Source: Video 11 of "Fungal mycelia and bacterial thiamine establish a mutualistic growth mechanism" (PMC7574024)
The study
The authors grow the filamentous fungus Aspergillus nidulans together with the bacterium Bacillus subtilis and study, by live imaging, genetics and metabolite analysis, how the two affect each other's spread and growth.

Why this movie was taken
It is a soil-sandwich test meant to mimic natural, water-unsaturated ground. A square of agar carrying the co-culture (right) and a new square of agar (left) are placed a few millimetres apart, and the gap is filled with soil particles. This is the condition with both fungus and soil; separate movies omit the fungus or the soil. Green is fluorescent protein made by B. subtilis (channel labelled EGFP; the paper's green strains carry ZsGreen). Grey is transmitted light (DIC), showing hyphae, soil and agar; the fungus has no fluorescent label mentioned. Single wide view, one frame every 30 min, about 48 h, 96 frames. The printed clock ends at 23:30, apparently restarting after 24 h (so 47:30). Scale bar 1,000 µm.

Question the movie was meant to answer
Where are the hyphae and the green bacteria over time across the right agar, the soil and the left agar, and does either cross the gap?

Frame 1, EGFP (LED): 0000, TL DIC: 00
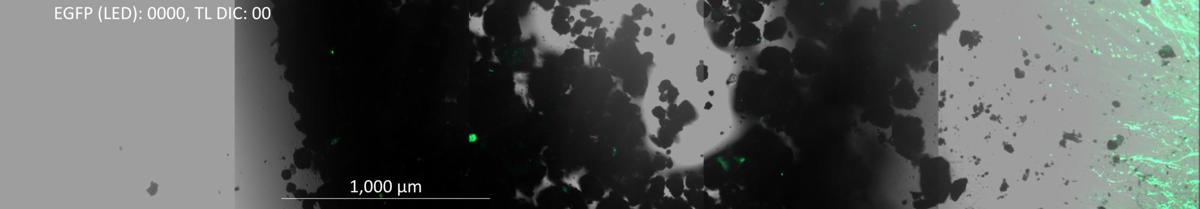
The fungus and the bacterium share the right-hand agar, and the experiment asks whether either can cross about 3 mm of soil to fresh agar. Aspergillus nidulans grows by tip extension: each hypha is a walled tube fed with cytoplasm from behind, so it can bridge air-filled pores. Bacillus subtilis swims with flagella and needs continuous liquid, which water-unsaturated soil breaks up. In other systems, the liquid film along hyphae carries motile cells across air gaps (Pseudomonas on Pythium, PMC13637486), and that is the idea under test here.

At the start, fluorescent-protein-expressing B. subtilis occupies the far end of the co-culture agar, in fine streaks that point toward the soil and thin out roughly 0.5-0.7 mm short of its edge. Such linear, fanned tracks suggest cells lined up along radiating hyphae. The fungus is probably well ahead of them: a few fine, straight lines already lie beside the grains at the soil edge. Most of the agar between is too brightly lit for thin hyphae to show, so the mycelium may be more extensive than it looks. The new agar shows neither hyphae nor bacterial signal, with the same limit for hyphae. A few isolated bright specks already lie within the soil, far from the front; these are probably autofluorescent particles rather than migrants. The packed soil blocks transmitted light, so anything growing inside it could go unseen; open pores and the less brightly lit margin of the far agar will give the clearest evidence.

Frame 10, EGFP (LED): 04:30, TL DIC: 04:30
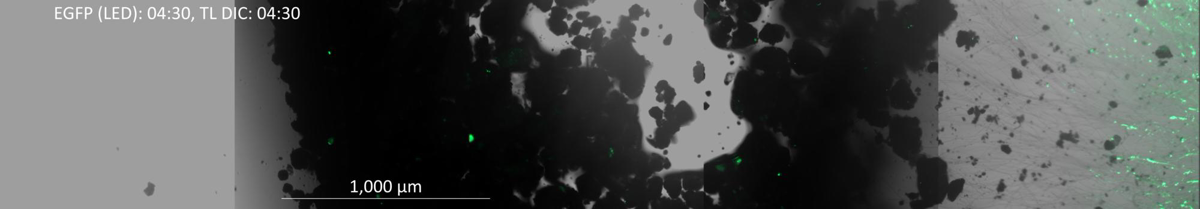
The fungus already spans the agar up to the soil while the bacterial front stays behind. Fine dark lines become visible across most of the agar between about 1:00 and 4:00, forming a dense array of nearly parallel hyphae that reaches the soil edge. They emerge near the bacteria and near the soil before they show in between, and they become visible as the agar darkens out of display saturation, so much of this is probably existing mycelium coming into view; it cannot be used as an extension rate. The darkening itself suggests that hyphae are also branching and thickening, though focus or illumination could contribute.

B. subtilis streaks keep their positions and follow the hyphal direction, supporting association with the mycelium. Their signal drops sharply in the first hour, then more slowly. Some cells may have dispersed from the streaks along thin water films, but bleaching or focus drift could contribute, so dimming alone does not show bacterial death.

Neither organism is visible in the open pore or on the new agar. The fixed soil specks remain in place, as expected of particles.

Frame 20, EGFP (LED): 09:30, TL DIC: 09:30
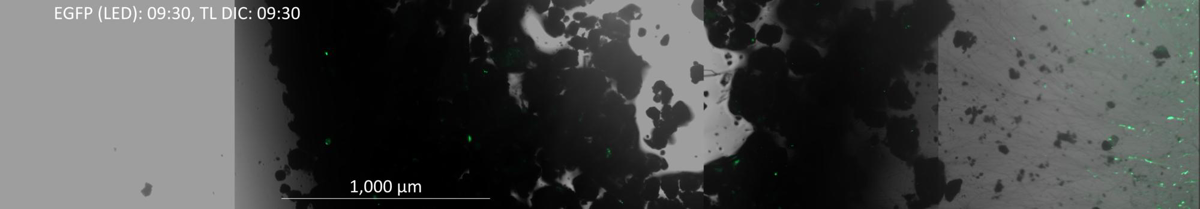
The fungus has come through the near soil: at about 8:30 faint thin lines appear at the side of the open pore facing the co-culture, and by 9:30 a few fine, straight filaments reach from the grains to a particle in the pore. They look like leading hyphae. The pore wall lies about 1 mm inside the soil, and hyphae stood at the soil edge from the start, so the average advance through the grains is at least about 0.12 mm/h; the true rate is higher if the tips set out later. Each tip can cross air because its wall supports it and water and cytoplasm come from the mycelium behind.

The co-culture agar transmits progressively less light, perhaps because the mycelium is branching and thickening, though illumination or focus could contribute.

B. subtilis streaks stay put, with no signal on the new filaments. Their dimming continues, but the fixed soil specks fade too, which favours bleaching or focus drift over cell dispersal as the main cause. The new agar remains visibly uncolonised.

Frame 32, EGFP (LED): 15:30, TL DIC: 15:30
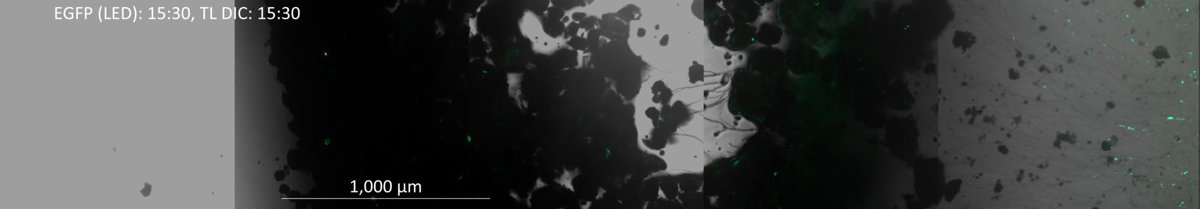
The fungus is turning its first threads into a bridge across the open pore. Between 10:30 and 13:30 more hyphae enter from the co-culture side, some fork, and the leading ones reach the grains in the middle of the pore. This supports my reading of the earlier filaments as hyphae. Several strands darken and look wider than a single *A. nidulans* hypha, which is usually a few micrometres across. They may be bundles, or hyphae coated in water, which would provide the liquid film that swimming bacteria need.

A diffuse fluorescent haze appears in the near soil by about 14:30 and is stronger and patchier at 15:30. The fixed specks do not brighten with it, so a general exposure change is unlikely. *B. subtilis* has probably reached this soil and is multiplying there, out of focus behind the hyphal front, although fungal or soil autofluorescence remains possible. No path from the agar streaks is visible, and the pore hyphae carry no clear signal. The new agar is still uncolonised.

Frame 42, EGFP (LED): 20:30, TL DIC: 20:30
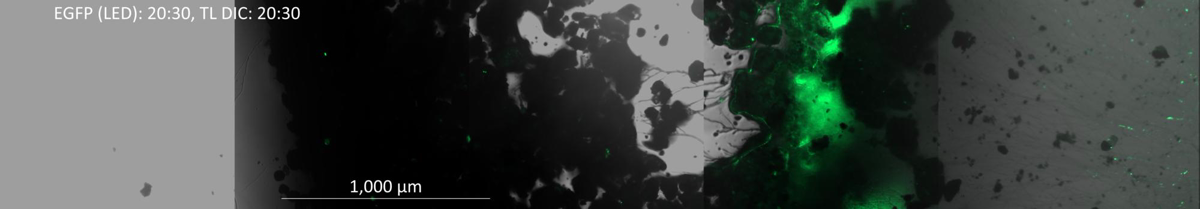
*B. subtilis* is now almost certainly growing inside the near soil. The haze that was faint at 15:30 intensifies every hour into bright patches between grains, while the fixed specks and agar streaks do not brighten. That makes autofluorescence or an exposure change unlikely. The patches mostly brighten in place, so local multiplication probably outweighs continued arrival, perhaps in water-filled pores fed by nutrients from the agar or by hyphal products.

Thin fluorescent lines also outline grains and, clearly from about 16:00, the margin of the open pore. Cells have probably spread there through water held against grain surfaces or along hyphae hidden there. From about 19:30 a fluorescent spot also appears on the thick hyphal bundle itself, roughly 30 µm out from the pore wall, and it brightens through 20:30. Bacteria have probably begun to move out along the strands and settle where they converge and hold water; the rest of the span is still dark.

The fungus has crossed: from about 17:30-18:00, fine lines lengthen across the soil-facing margin of the new agar, one by about 0.15 mm in half an hour (roughly 0.3 mm/h), as tip growth would. About 3 mm in 18 h is an average of at least 0.17 mm/h. No bacteria are visible there.

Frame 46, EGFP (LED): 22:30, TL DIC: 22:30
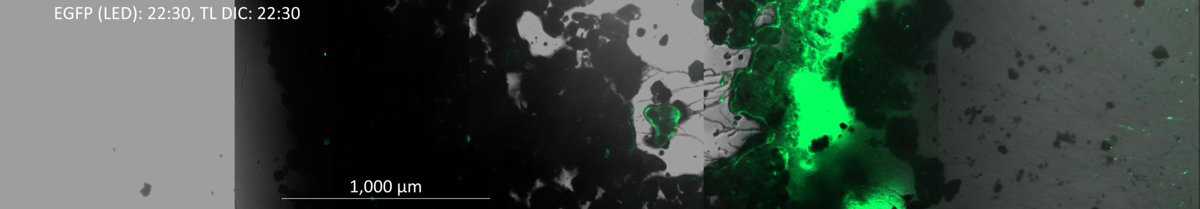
*B. subtilis* has now very probably crossed air-filled space. A grain in the middle of the open pore, which hyphae reached hours ago, shows faint signal at 21:30, a fluorescent outline at 22:00 and a brighter rim at 22:30. The grain lies roughly 0.2-0.3 mm from the colonised pore wall, and in this view only hyphae link the two. The fluorescent spot at the base of the thick hyphal bundle brightened before the grain did and more than doubles over this interval, while a small particle held among the strands also lights up from about 21:00. This order, wall, bundle, then grain, is the strongest support so far for transport along hyphae: cells probably moved through the water film along those strands, then spread and multiplied in water held on the grain. The middle of the span carries no clear signal, so traffic there may be sparse or brief, and a wet contact above or below the focal plane remains possible.

In the near soil, the patches brighten to saturation and expand between grains, consistent with continued multiplication, though saturation now hides further increases. At the edge of the new agar the hyphae lengthen and a further one appears, without bacterial signal.

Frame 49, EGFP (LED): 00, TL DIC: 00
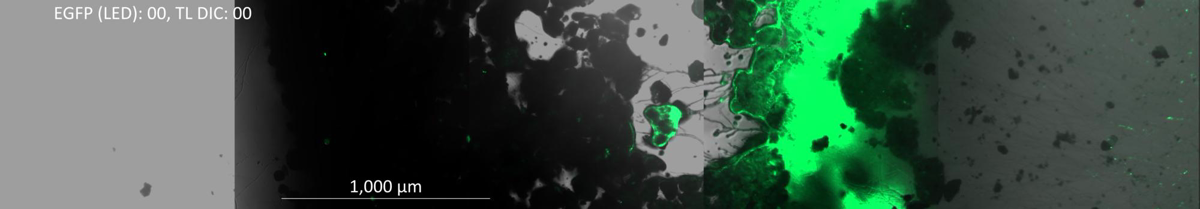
*B. subtilis* is establishing itself on the mid-pore grain and has probably reached the pore's far wall. The grain's rim thickens, and its side facing the co-culture saturates by 23:00, with further spread at 23:30 and 24:00 (clock reset to 00). Going from first faint signal to saturation in about 1.5 h fits a few cell divisions plus continued arrivals in the grain's water film. The brightest side faces the hyphal bridge, as expected if cells enter there. A thin fluorescent line on the far wall, barely visible at 22:30, is clearer by 23:30, so cells probably continue from grain to grain through films along hyphae or at contacts. The spot at the base of the hyphal bundle reaches its peak at about 23:30, so bacteria still occupy the route's entrance, but the middle of the span stays almost dark.

In the near soil, separate bacterial patches merge, the lower gap filling mostly between 23:00 and 23:30. Growth probably drives this, though saturation exaggerates apparent spread. Hyphae at the new agar's edge carry no bacterial signal.

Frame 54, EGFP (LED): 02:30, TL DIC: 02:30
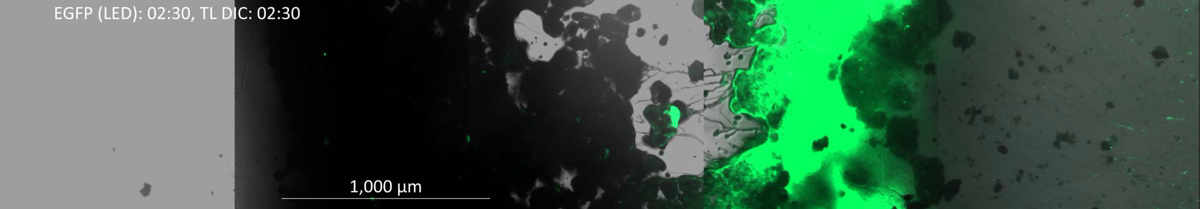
*B. subtilis* keeps consolidating in the near soil, but its outpost beyond it has contracted. Below the hyphal bridge, bacterial patches spread about 0.1-0.2 mm toward the pore wall, fastest between 01:00 and 02:00. They fill spaces between grains that previously had only fluorescent outlines, consistent with thin-film colonisation followed by multiplication.

On the mid-pore grain, the side facing the co-culture stays saturated while the remaining rim dims from about 00:30 and is nearly gone by 02:30. The far-wall line and the spot on the hyphal bundle fade too, so my earlier reading of establishment at the far wall was premature. Bleaching alone would not explain such local loss. Perhaps the thin films drained or dried and cells withdrew into the wetter pocket beside the hyphae, though cells starving or losing fluorescence in place would look similar.

A weak diffuse glow rises over the co-culture agar; bacterial spread is possible, but light scattered from the saturated soil could produce it. More hyphae appear at the new agar's edge, so the fungus is still arriving or branching there, without bacterial signal.

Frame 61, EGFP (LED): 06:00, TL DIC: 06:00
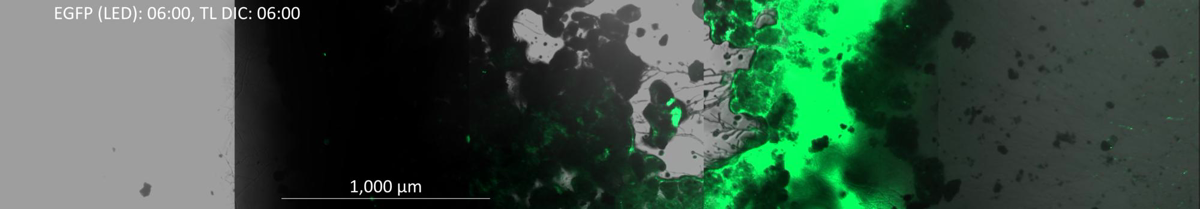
*B. subtilis* has probably passed the pore and begun colonising the far soil. A faint, patchy signal emerges there at about 04:00-05:00 and strengthens through 06:00, reaching roughly 0.7-0.8 mm past the pore toward the new agar. It appears across much of that zone at once rather than as a sharp front, so sparse cells probably spread earlier and became detectable by multiplying, as in the near soil. Cells may have used the hyphal bridge or the continuous soil below the pore, where grain outlines also brighten. The mid-pore grain gains a second bright patch by 05:00, so this outpost persists.

The fungus changes its programme in the pore's air: from about 04:00 unbranched stalks, up to roughly 0.1 mm long, rise from the pore wall and strands, and one tip starts to swell by 06:00. They are probably young conidiophores, the aerial spore-bearing stalks of *A. nidulans* (PMC10253035). On the new agar the hyphae multiply and branch, reaching at least 0.3 mm in from the soil, still without bacterial signal.

Meanwhile, the near-soil population fades from its margins and around grains, fastest after 04:00. Opposite changes in neighbouring soil argue against an exposure shift. Nutrient or oxygen depletion, sporulation, drying or emigration could explain the loss, as could bleaching; dimming does not establish death.

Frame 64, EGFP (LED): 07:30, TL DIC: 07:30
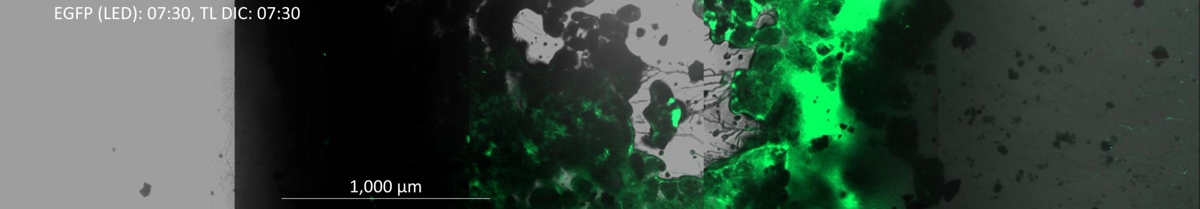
*B. subtilis* keeps building up in the far soil while its near-soil population declines. Across the far soil, faint patches brighten and multiply every half hour, mostly in place, consistent with cells dividing in separate wet pockets. Their abrupt limit toward the new agar coincides with an image-tile seam, so the 0.7-0.8 mm I gave earlier is a minimum reach, not a biological front.

In the near soil, signal drops below saturation first around grains and toward the pore, re-exposing grain outlines, while the widest gaps stay saturated. Thin layers would show a general decline first, whether from starvation, low oxygen, sporulation or emigration. The far-soil gain could include migrants, but no stream of cells is visible. The weak glow over the co-culture agar appears to subside too, favouring scattered light over bacterial spread there.

The mid-pore outpost persists, although its smaller patch shrinks. Along the hyphal bridge the stalks multiply and several now end in round heads, which supports reading them as conidiophores: the fungus is investing in spores where it meets air. On the new agar the mycelium grows denser at its edge, with no bacteria.

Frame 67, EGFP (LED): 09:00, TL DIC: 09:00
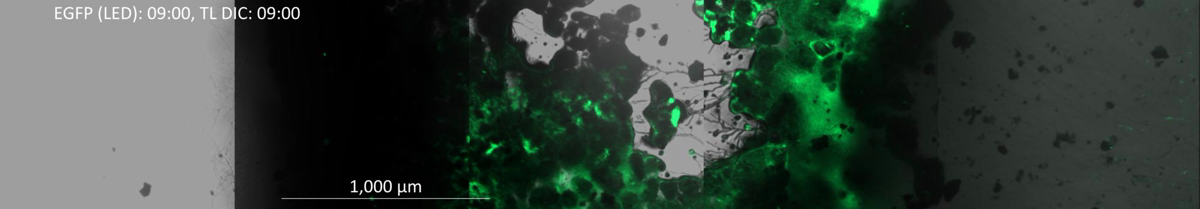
The dense near-soil *B. subtilis* population is now declining even in the widest gaps, which had stayed saturated until now. The largest gap starts losing saturation by 08:00 and is almost entirely below it by 09:00. Fine swirling streaks appear inside, perhaps aligned chains or bundles of cells as in *B. subtilis* biofilms, though hyphae could be among them. A bright rim around one small grain lasts longer, perhaps where water and cells are retained. ZsGreen is generally a stable protein, so such a fast loss suggests cell lysis or departure more than halted synthesis, but bleaching, acidification or sporulation could contribute.

In the far soil, patches still brighten in place, consistent with continued growth. From about 08:30, faint signal also appears beyond the tile seam, roughly 0.1 mm closer to the new agar, supporting the earlier view that the seam was not the biological limit.

The mid-pore outpost persists. Many round-headed conidiophores now stand along the bridging hyphae and the pore wall, so the fungus is moving from exploring the pore to making spores in it. Two of the heads are rimmed with fluorescence, perhaps bacteria in a clinging water droplet, though the heads' own fluorescence is possible. On the new agar the mycelium continues to spread, without detectable bacteria.

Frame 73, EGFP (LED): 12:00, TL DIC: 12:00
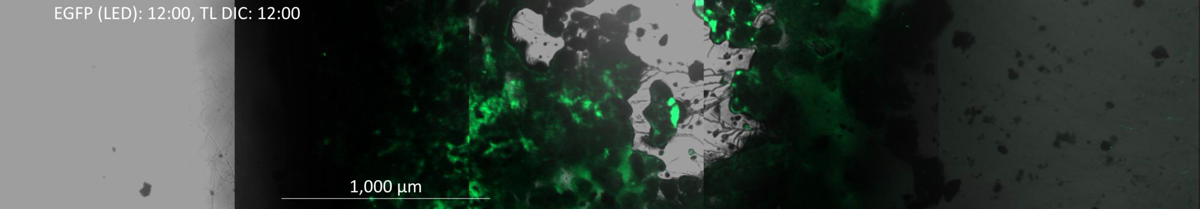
The near-soil *B. subtilis* population keeps fading, now almost everywhere at once. The broad gap dims smoothly from 09:00 to 12:00, and the long-lasting grain rim fades with it, with no front of departing cells. This favours lysis or loss of fluorescence in place over mass emigration. Pockets beside the open pore and on the mid-pore grain stay bright under the same illumination, so bleaching alone is unlikely. Better oxygen supply near air could help sustain them, since ZsGreen needs oxygen to mature, but saturation may hide some decline.

In the far soil, bacterial patches strengthen until about 10:30-11:00, then mostly hold while some brighten and others fade, suggesting local growth and turnover. Faint patches now reach roughly 0.4-0.5 mm beyond the tile seam, about 0.4 mm short of the new agar.

At that agar's edge, branching hyphae spread within a soft shadow that widens away from the soil, probably denser, partly out-of-focus mycelium, now visible to at least 0.4 mm in. Bacteria remain undetected there.

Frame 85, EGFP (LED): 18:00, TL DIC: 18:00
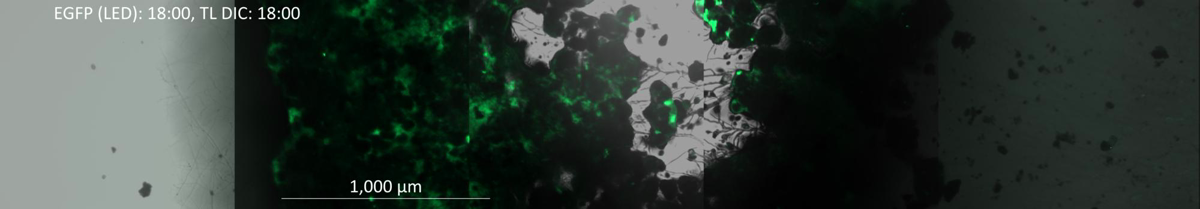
*B. subtilis* has now crossed most of the far soil. Between 12:00 and 16:00, patches emerge progressively toward the new agar, advancing about 0.4-0.5 mm (roughly 0.12 mm/h), then brighten in place and outline the last visible grains at the agar margin. Arrival of cells followed by multiplication in wet pores explains this best, probably helped by hyphae that passed hours earlier, though these are hidden here. Patches nearer the pore dim first; newer ones fade after about 16:00-17:00, but the outermost pockets, against the new agar, are still brightening. Growth and decline thus seem to travel together, as if each pocket exhausts a local resource, though bleaching could add to it.

Near-soil signal is almost gone away from the pore, and the mid-pore patch breaks into small spots, so contact with air does not by itself preserve a pocket.

On the new agar, *A. nidulans* hyphae extend and thicken. A diffuse fluorescence rises there from about 16:30-17:00, possibly spreading bacteria; but it is featureless, and a weaker rise appears over the co-culture agar. In the fungus-free run, where the wider soil stays dark, a faint featureless glow also appears on the far side at about 43 h, so background remains a real possibility.

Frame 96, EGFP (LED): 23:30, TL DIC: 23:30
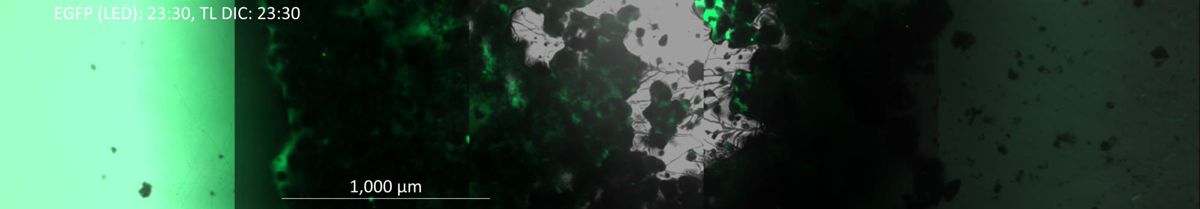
*B. subtilis* has reached the soil against the fresh agar and is probably, though not certainly, spreading onto the agar itself. Fluorescence over that agar rises at every step and faster with time, roughly doubling each one to two hours, as a growing population would. No cells or advancing front are resolved, and within the marginal strip the glow is weakest beside the soil and stronger farther into the agar, which does not look like spread from the pockets at the edge. The fungus-free run also gains a faint glow on the far side from about 43 h, again rising away from the soil, so part of this signal may be background; here it is much stronger, although the two displays may not share a scale. Cells in liquid on or beneath the agar, out of focus, remain a plausible source. Scatter from the soil is unlikely because the neighbouring pockets are dimmer.

Beside the agar margin, a bacterial pocket brightens and extends along a grain while older far-soil patches and the mid-pore grain fade, as if growth follows fresh nutrients outward. One pocket at the open pore stays bright.

*A. nidulans* becomes visible roughly 0.1 mm farther onto the new agar, a minimum because the brighter agar beyond hides thin hyphae. The fungus arrived about a day before this rise, consistent with hyphal paths guiding the crossing.

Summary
*A. nidulans* advances as walled, tip-growing hyphae fed from behind, so it can span air-filled pores. *B. subtilis* needs liquid and probably follows in films along hyphae and grains. Times here are total elapsed hours. Hyphae were already at the soil edge at the start, entered the open pore at 8.5-9.5 h and bridged it by 15.5 h. They grew onto the new agar from about 18 h, an average of at least 0.17 mm/h over 3 mm. From about 28 h the hyphae in the pore raised round-headed stalks, probably conidiophores. Bacterial signal appeared in the near soil at about 14.5 h and multiplied to saturation. It lit the base of the hyphal bundle at 19.5-20.5 h, the mid-pore grain at 21.5-22.5 h and the far soil at 28-30 h, and reached the new agar's margin by about 40 h. Patches mostly brightened in place, so sparse arrivals followed by division explain the spread best. Near-soil signal fell from about 28 h and far-soil patches dimmed later, while a diffuse fluorescence rose over the new agar from about 41 h to the end at 47.5 h.

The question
Hyphae cross: the 15:30 frame shows the pore bridge, and hyphae lengthen on the new agar from 18:00, then branch there through day two. Inside the opaque soil their path is hidden. Bacteria begin in streaks on the co-culture agar (first frame), fill the near soil, occupy the mid-pore grain (02:30, day two), then the far soil (09:00, day two) and the last grains beside the new agar (18:00, day two), so they cross the gap. Whether they grow on the new agar is probable but unproven: its glow has no resolved cells or front, and a fainter one appears on the far side of the fungus-free run. Fungus precedes bacteria by about a day. In the fungus-free run bacteria grow on their agar but reach only a few grains within about 0.3 mm of it in 48 h. In the run with fungus but no soil, bacteria stay close to the co-culture agar. So crossing here goes with having both fungus and soil. Signal at the base of the bundle before the grain beyond it supports travel along hyphae, but moving cells are not resolved.

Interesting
1. Bacterial growth and decline travel outward together: the near soil empties while farther pockets brighten. Each pocket may exhaust nutrients or oxygen and then lyse, sporulate or lose cells. I am fairly sure of the pattern but unsure of the cause; bleaching may contribute. Viability and sporulation reporters, a constitutive second fluorophore and reduced illumination would test this.

2. The fungus makes probable conidiophores in the open pore within about a day of reaching it, while bacteria crowd the soil around it. Air exposure alone may trigger this, or the bacteria may change its timing. I am fairly confident of the structures, not of any bacterial effect. Filming the same pore with fungus alone, with a reporter for the conidiation regulator *brlA*, would test it.

3. The mid-pore grain is colonised across a hyphal bridge whose strands look wider than single hyphae, after a bacterial spot forms at the bridge's base, and its fluorescent rim later contracts. Hyphae may hold intermittent water films that gate bacterial passage. Confidence is moderate to high for the route and low for drainage. High-speed, high-magnification imaging with a water dye, controlled humidity, and flagella-deficient bacteria could separate swimming from growth or passive flow.

